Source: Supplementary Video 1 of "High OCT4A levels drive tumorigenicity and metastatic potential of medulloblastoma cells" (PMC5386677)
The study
The authors stably overexpress the pluripotency factor OCT4A by retroviral transduction in human medulloblastoma cell lines (Daoy, D283Med and the patient-derived USP-13-Med), and compare them with control cells in culture and in mice.

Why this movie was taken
It is a time lapse of the tumorsphere assay, in which cells are kept in ultra-low attachment wells in DMEM/F12 with B-27, N-2, EGF and bFGF. Images are greyscale, with no fluorescent marker described. Two panels are side by side: control left, OCT4A-overexpressing right. The file opens with Daoy and ends with USP-13-Med, as labelled; whether another line appears between is not known. Pictures were taken every 30 min for 4 days. No clock or scale bar is visible in the frames checked, and many frames are repeats, so frame number is not a reliable clock. Overlaid sentences are the authors' comments, not data.

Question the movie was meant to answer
How do tumorspheres form and change over time, and does this differ between control and OCT4A-overexpressing cells, in number, size or behaviour?

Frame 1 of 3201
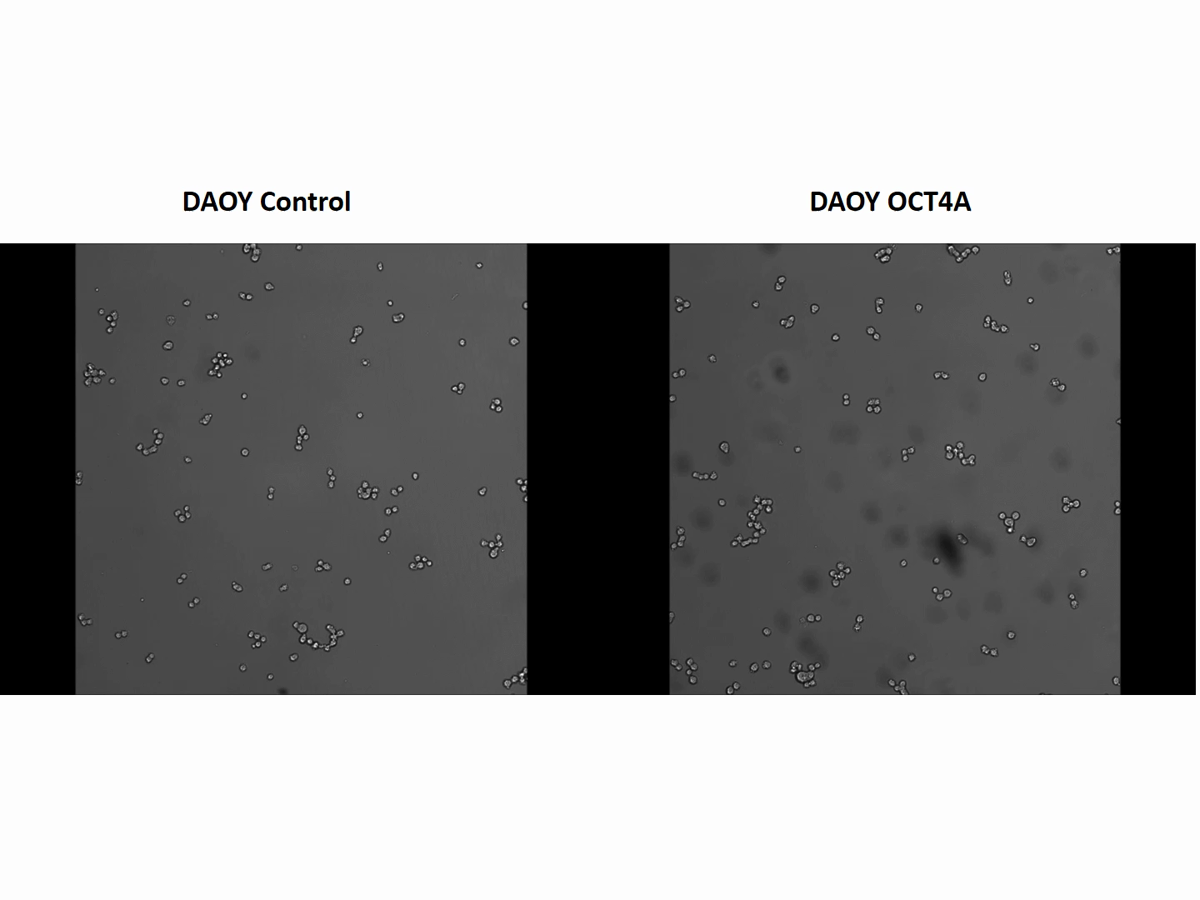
These are Daoy medulloblastoma cells, adherent tumour cells that have been denied a surface to grip. On ultra-low attachment plastic they cannot build focal adhesions or spread, so survival depends on resisting anoikis, the death that follows loss of anchorage, and on cell-cell contacts. The serum-free medium with EGF and bFGF favours stem- or progenitor-like cells, which in other work can proliferate into tumorspheres. A sphere can therefore arise by division of a founder cell, by collision and adhesion of neighbours, or by fusion of clusters. The experiment asks whether excess OCT4A, a POU-family transcription factor of the pluripotency network, changes these behaviours.

At the start both populations are rounded and unspread, lying as single cells, pairs, short chains and small open clusters. Each cell keeps a distinct outline, so contacts are still loose and no compacted sphere exists. These groups probably reflect incomplete dissociation or early sticking, since there has been little time for clonal growth. The OCT4A cells include a branching chain of more than a dozen cells, but the controls also have multicellular groups, so this is no clear difference yet. Blurred dark shapes in the OCT4A well may be material out of focus, perhaps including suspended cells, which makes starting density hard to compare.

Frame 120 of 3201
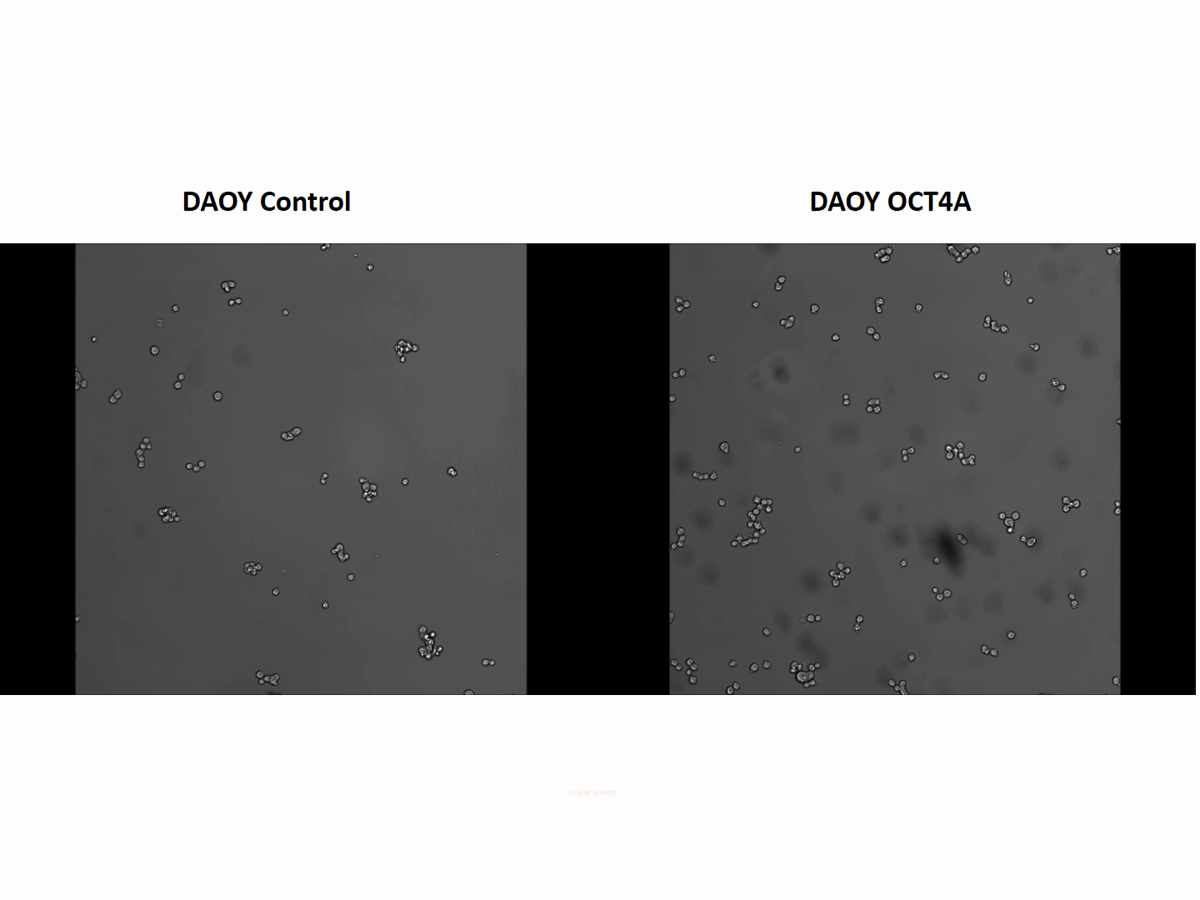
The control population mostly thins out, and the cells left in view sit in somewhat tighter clusters. The whole change comes in a single picture step: visible cells fall by nearly half, from roughly 150 to 80, and multicellular groups also become fewer, so loss from view outweighs any gathering so far. Some of the remaining groups are denser than the early chains, including a knot of roughly ten cells near the lower edge of the field. Unanchored cells can drift, meet and stick; in other cell types cadherins hold such contacts and actomyosin tension then rounds the group up, and that is probably beginning here. Cells are still individually visible, so these are loose aggregates rather than mature spheres.

The missing cells may have floated out of view or out of focus, which is likely for unattached cells in liquid. Because the whole arrangement has changed at once, clusters cannot be matched one to one, and division or death cannot be judged.

The OCT4A cells sit in exactly their starting positions, most likely because that panel is still paused, so this is no evidence that they aggregate more slowly. The authors' "Similar Density" comment fits the starting fields, which each show about 150 cells.

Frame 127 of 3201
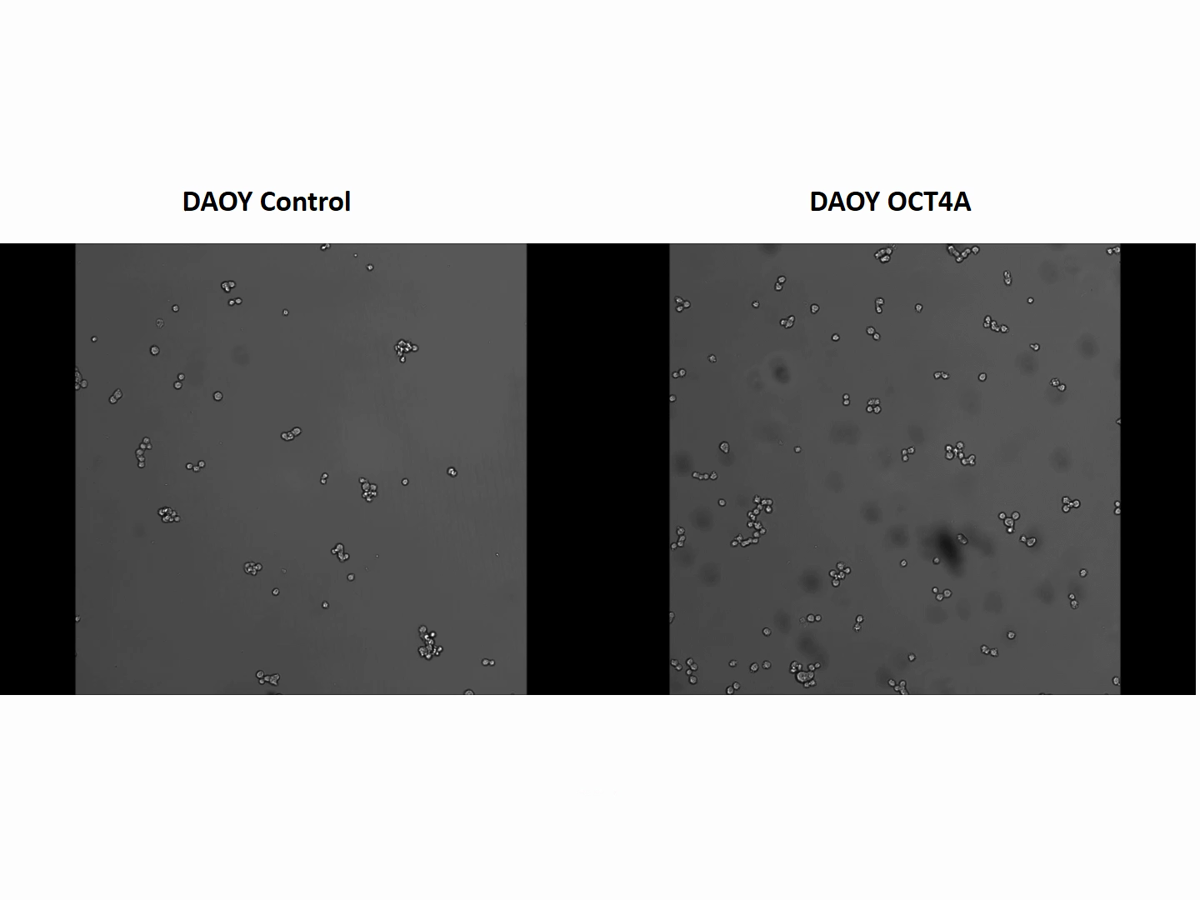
Neither population visibly changes over this interval. Every control cell and cluster keeps its position and outline, including the unattached singles and pairs, which would be the likeliest to drift in liquid. Stillness this complete most likely means a repeated image, not cells that have stopped moving or sticking, so it says nothing about the rate of aggregation. The OCT4A cells also remain at their starting positions, so the two lines still cannot be compared over time.

The held view does show how far the control cells have got. Their largest groups remain lobed, with individual cells bulging from the edges, so contacts have not yet spread enough to smooth the surface into a compact sphere. Several singles and pairs lie close to clusters without having joined them, leaving a pool of cells that could later be added by collision, divide or die.

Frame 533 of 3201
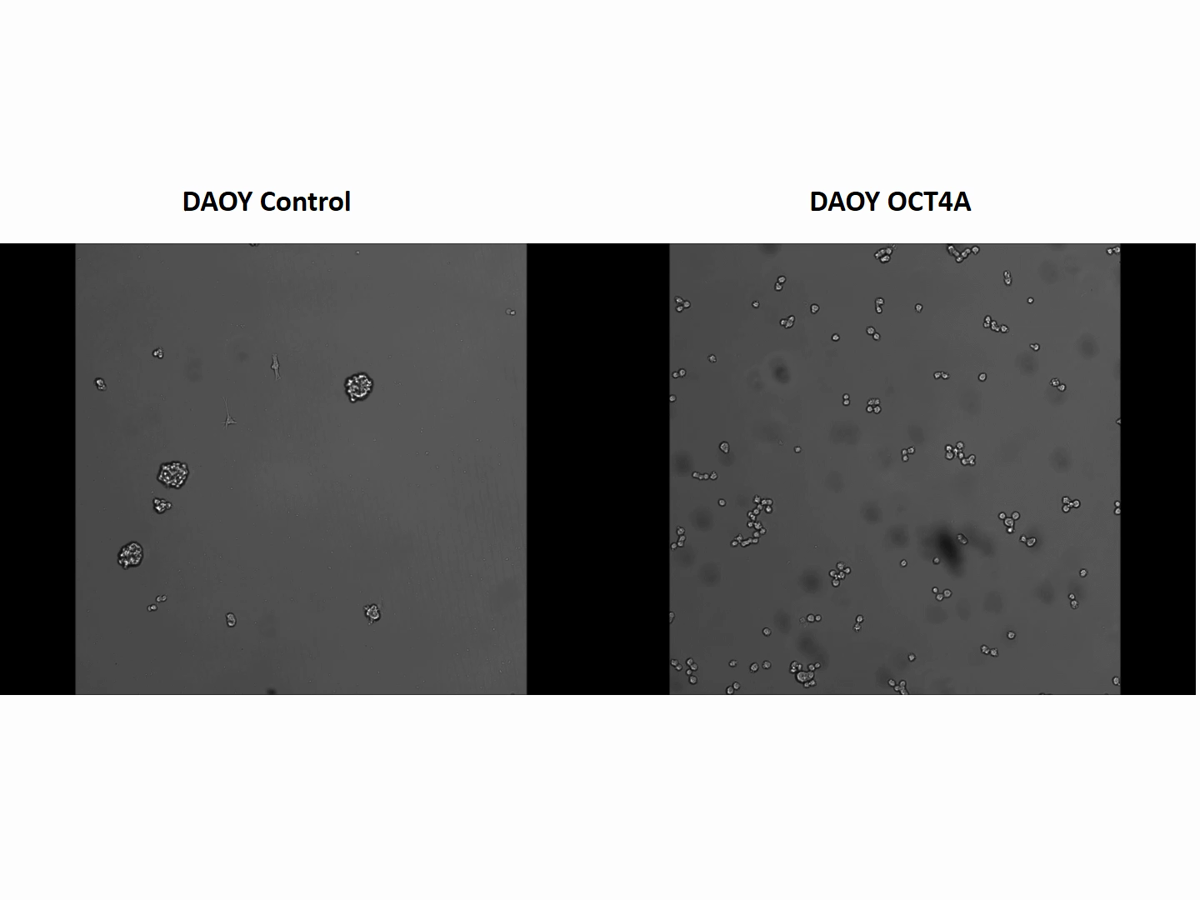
The control cells have consolidated from loose aggregates into tumorspheres, and several routes can be followed. Clusters fuse: two neighbours join into one body, which the authors label "Expansion", and it rounds up at the next step; later two others touch as a notched pair and become a single round sphere. Cells also divide: at least two isolated single cells turn into touching pairs in place, with no neighbour close enough to have joined them. Traffic matters too, because one of the three large spheres enters ready-made from the upper margin while other clusters leave.

The labelled body can be followed as it drifts. After its fusion it widens its outline area by about a quarter with no large partner seen to join, which fits division, though captured single cells could add to it. Each of the three spheres probably holds a few dozen cells. The smoother outlines fit stronger cell-cell contacts and actomyosin tension minimising the exposed surface, yet individual cells still bulge at the edges, so compaction is incomplete.

A couple of thin, spiky forms now lie apart from the spheres. They take the place of round cells seen one step earlier, so they are probably living cells that have extended processes, perhaps testing the plastic, rather than collapsed debris.

The OCT4A cells remain at their starting positions, evidently a held image, so no comparison is possible yet.

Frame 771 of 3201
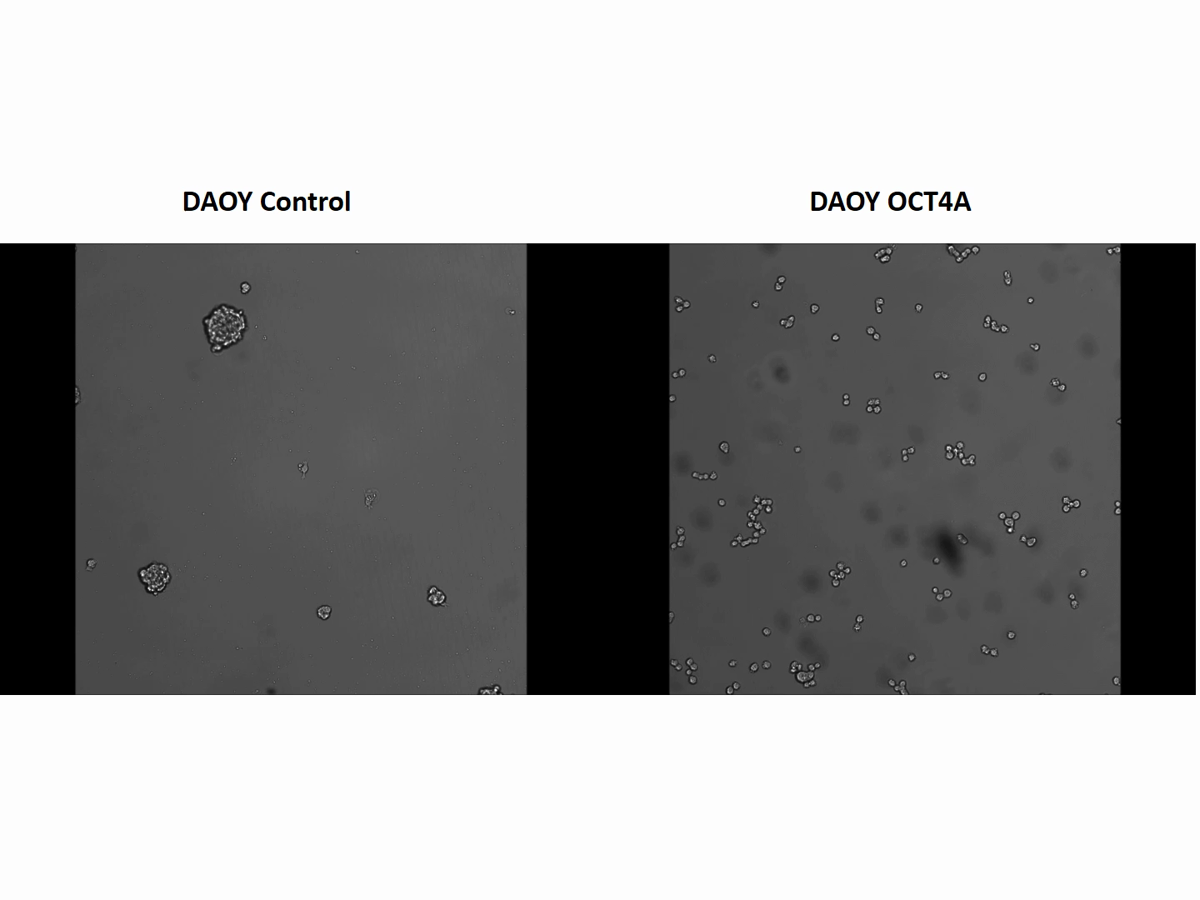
The control spheres are now growing by fusing with one another. The small cluster beside the middle sphere touches it and is mostly absorbed. That sphere and the upper one then draw together, touch as a notched doublet, fill the notch by the next step and become a single larger, round sphere, which persists. Both meetings match the authors' "Fusion" labels.

The merged sphere is about 30% wider than either partner, close to the 26% expected from pooling the cells of two equal spheres, so division is not needed to explain this jump. Cell-cell adhesion probably widened the contact while cortical tension and cell rearrangement rounded the pair up; other spheroids fuse in a similar way, though the liquid-drop picture does not predict every speed (PMC7387529). Cells still bulge from the rim, so it is not fully compacted.

Fewer spheres here need not mean fewer survivors, but some cells do seem to die. A granular cell beside the middle sphere carries a large clear bleb for several steps, then looks fragmented and vanishes, and similar blebbed forms appear later. Such ballooning suits a dying cell, although no death marker is used. The spiky forms, in contrast, keep changing shape and position, and one apparently rounds up again, so they were probably not firmly attached.

The OCT4A panel is still held at its start.

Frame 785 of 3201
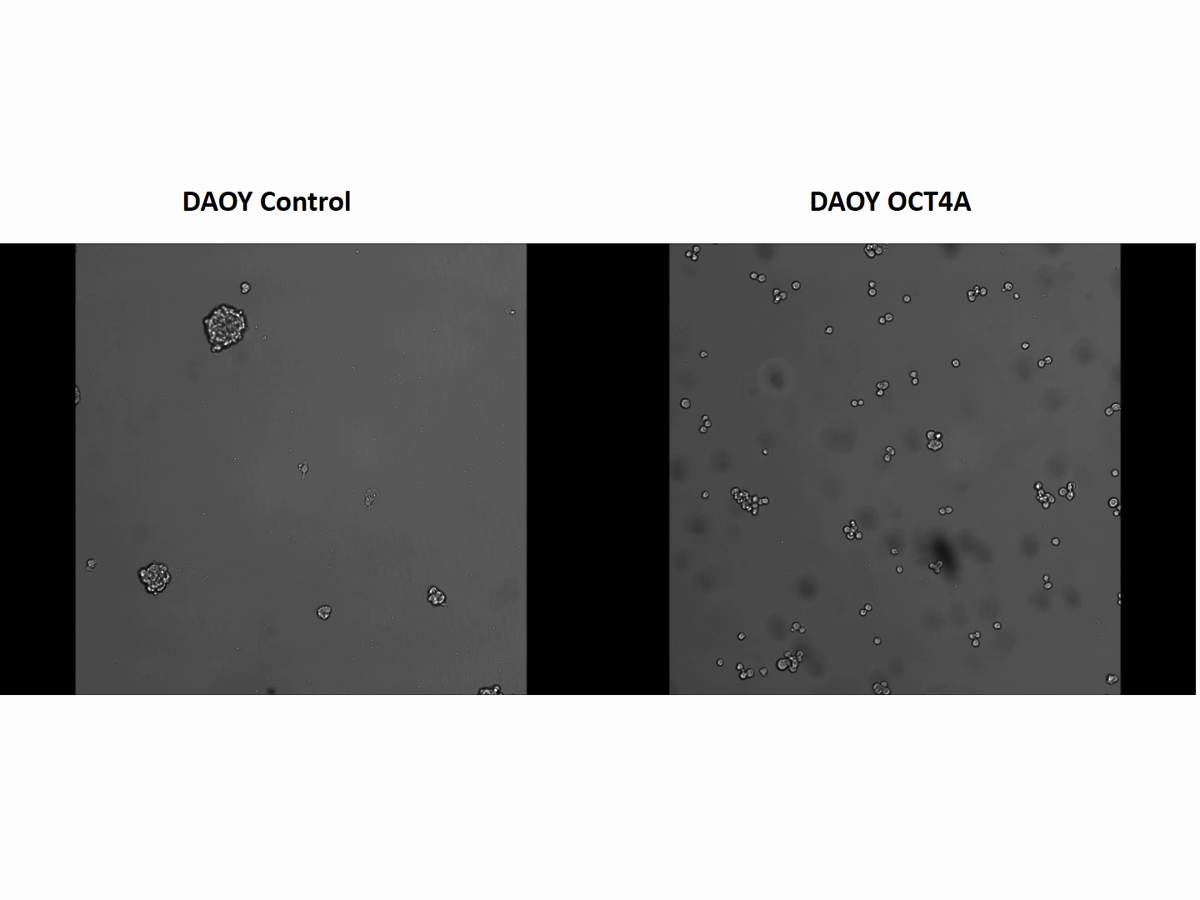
The OCT4A cells begin to move and contract their loose contacts into tighter groups, the first change seen in this population. The long branching chain is apparently replaced by a shorter, denser clump in nearly the same place, and a small compact cluster sits near where an open chain lay. Chains folding up without many added cells would fit adhesion spreading the contacts while cortical tension shortens the group, the same early step the controls took. Singles and pairs remain common, and individual cells are still distinct, so no sphere exists yet. Because most cells shift in a single jump, identities are uncertain, and collision cannot be separated from drift.

The blurred dark shapes barely move while the cells rearrange, so my earlier suggestion that they might include suspended cells looks less likely; they are probably fixed material out of focus.

The control spheres are unchanged, evidently now the held panel, so these early OCT4A cells should not be compared with that late state.

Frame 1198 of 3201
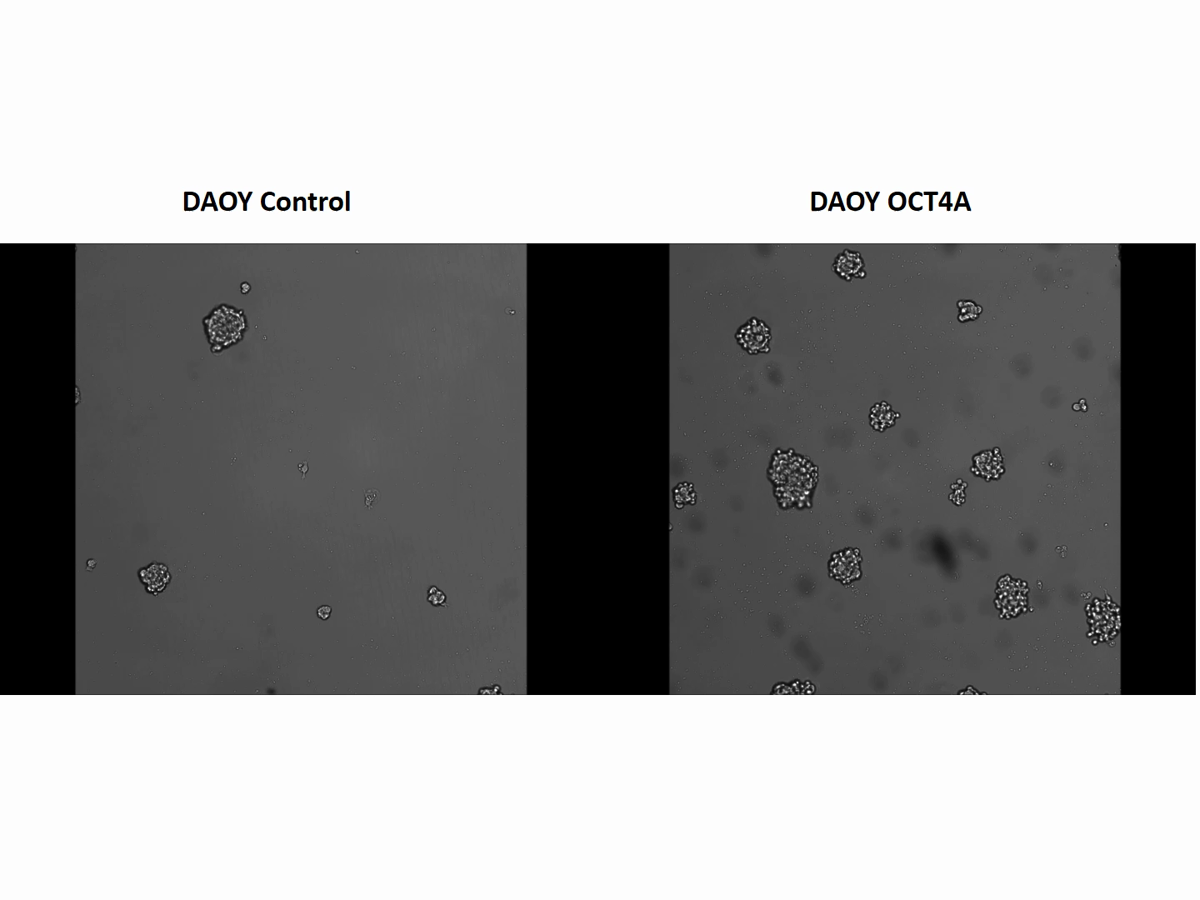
The OCT4A cells now gather into tumorspheres by the same route as the controls. Loose singles and pairs dwindle as knots form, clusters enlarge, and by the end about ten rounded groups fill the field with few free cells left. Two large neighbouring spheres touch through a narrow neck, become one bean-shaped body and then contract into a bigger, slightly elongated sphere of about the size expected from pooling them. Adhesion probably widens the neck before cortical tension rounds the whole.

Visible cells rise from about 115 to above 200 even though packed spheres hide many, so merging alone cannot account for the gain. Division is seen directly: at least four isolated single cells become touching pairs in place. The group labelled "Expansion", however, had just formed when two small groups and a single cell joined, so it is not a clean example of growth by division. A sizeable cluster also drifts in from the lower edge, so import counts too.

Compared with the held control view, OCT4A spheres are more numerous and the largest is bigger, although this is only about the 34th distinct OCT4A image against the 50th of the controls. That would fit enhanced survival or proliferation, but drift and local density could also produce it.

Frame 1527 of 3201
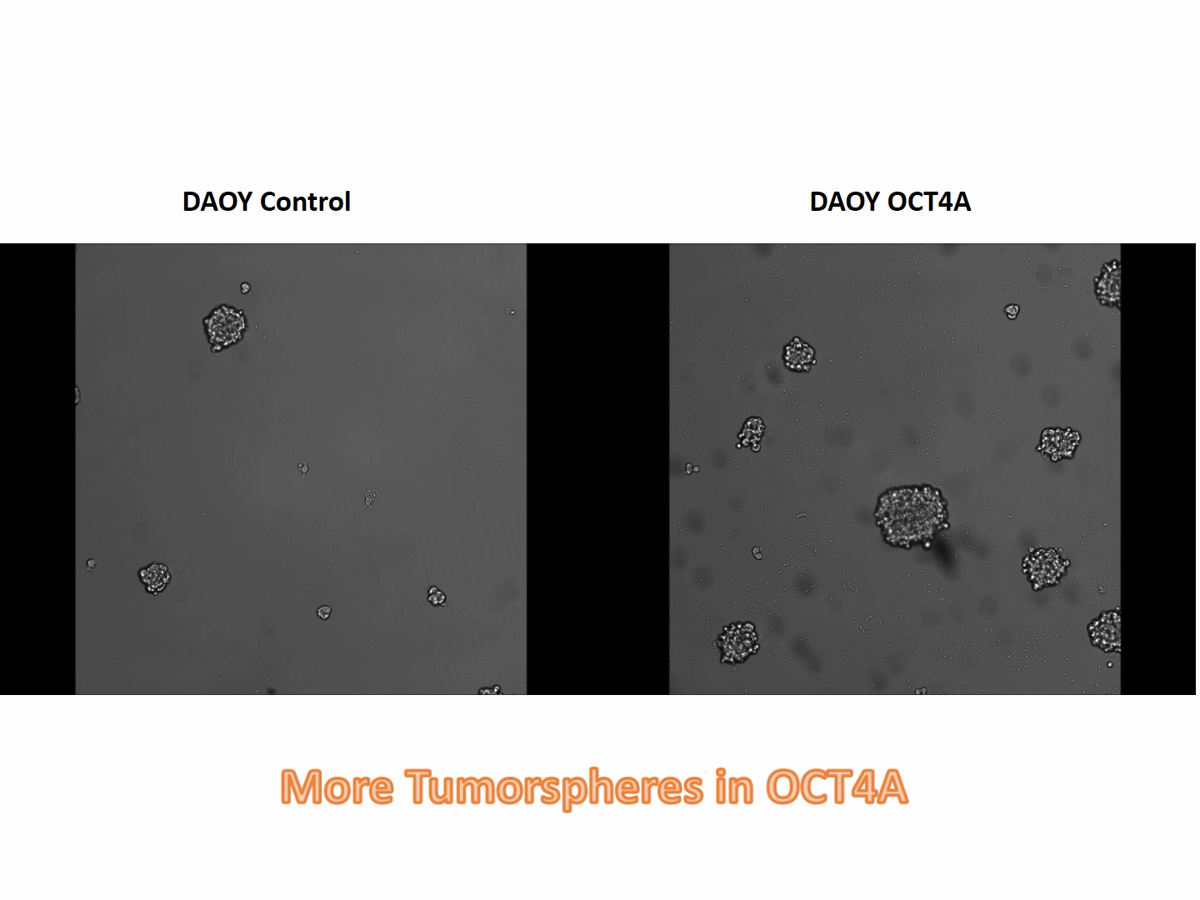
The OCT4A spheres keep growing by fusion, and here the intermediate steps are visible. The largest sphere touches a smaller neighbour and forms a notched doublet. The notch then fills as a second small cluster attaches to the opposite side, and the whole body becomes a single rounded mass. Adhesion probably widens each contact while cortical tension and cell rearrangement erase the seam. The final sphere is about the size expected from pooling the partners, so this step needs no division. It ends broader than tall with cells bulging at its rim, so rounding is incomplete, or it has turned.

Other spheres drift in and out of view, including one that apparently enters from the lower edge. The OCT4A view then stops changing, probably held at its endpoint. About eight OCT4A spheres remain, against two clear spheres and a few small clusters in the control, which supports the authors' "More Tumorspheres" comment even though fusion lowers the count. Better survival or proliferation could explain this, but a single drifting field cannot separate either from imported cells.

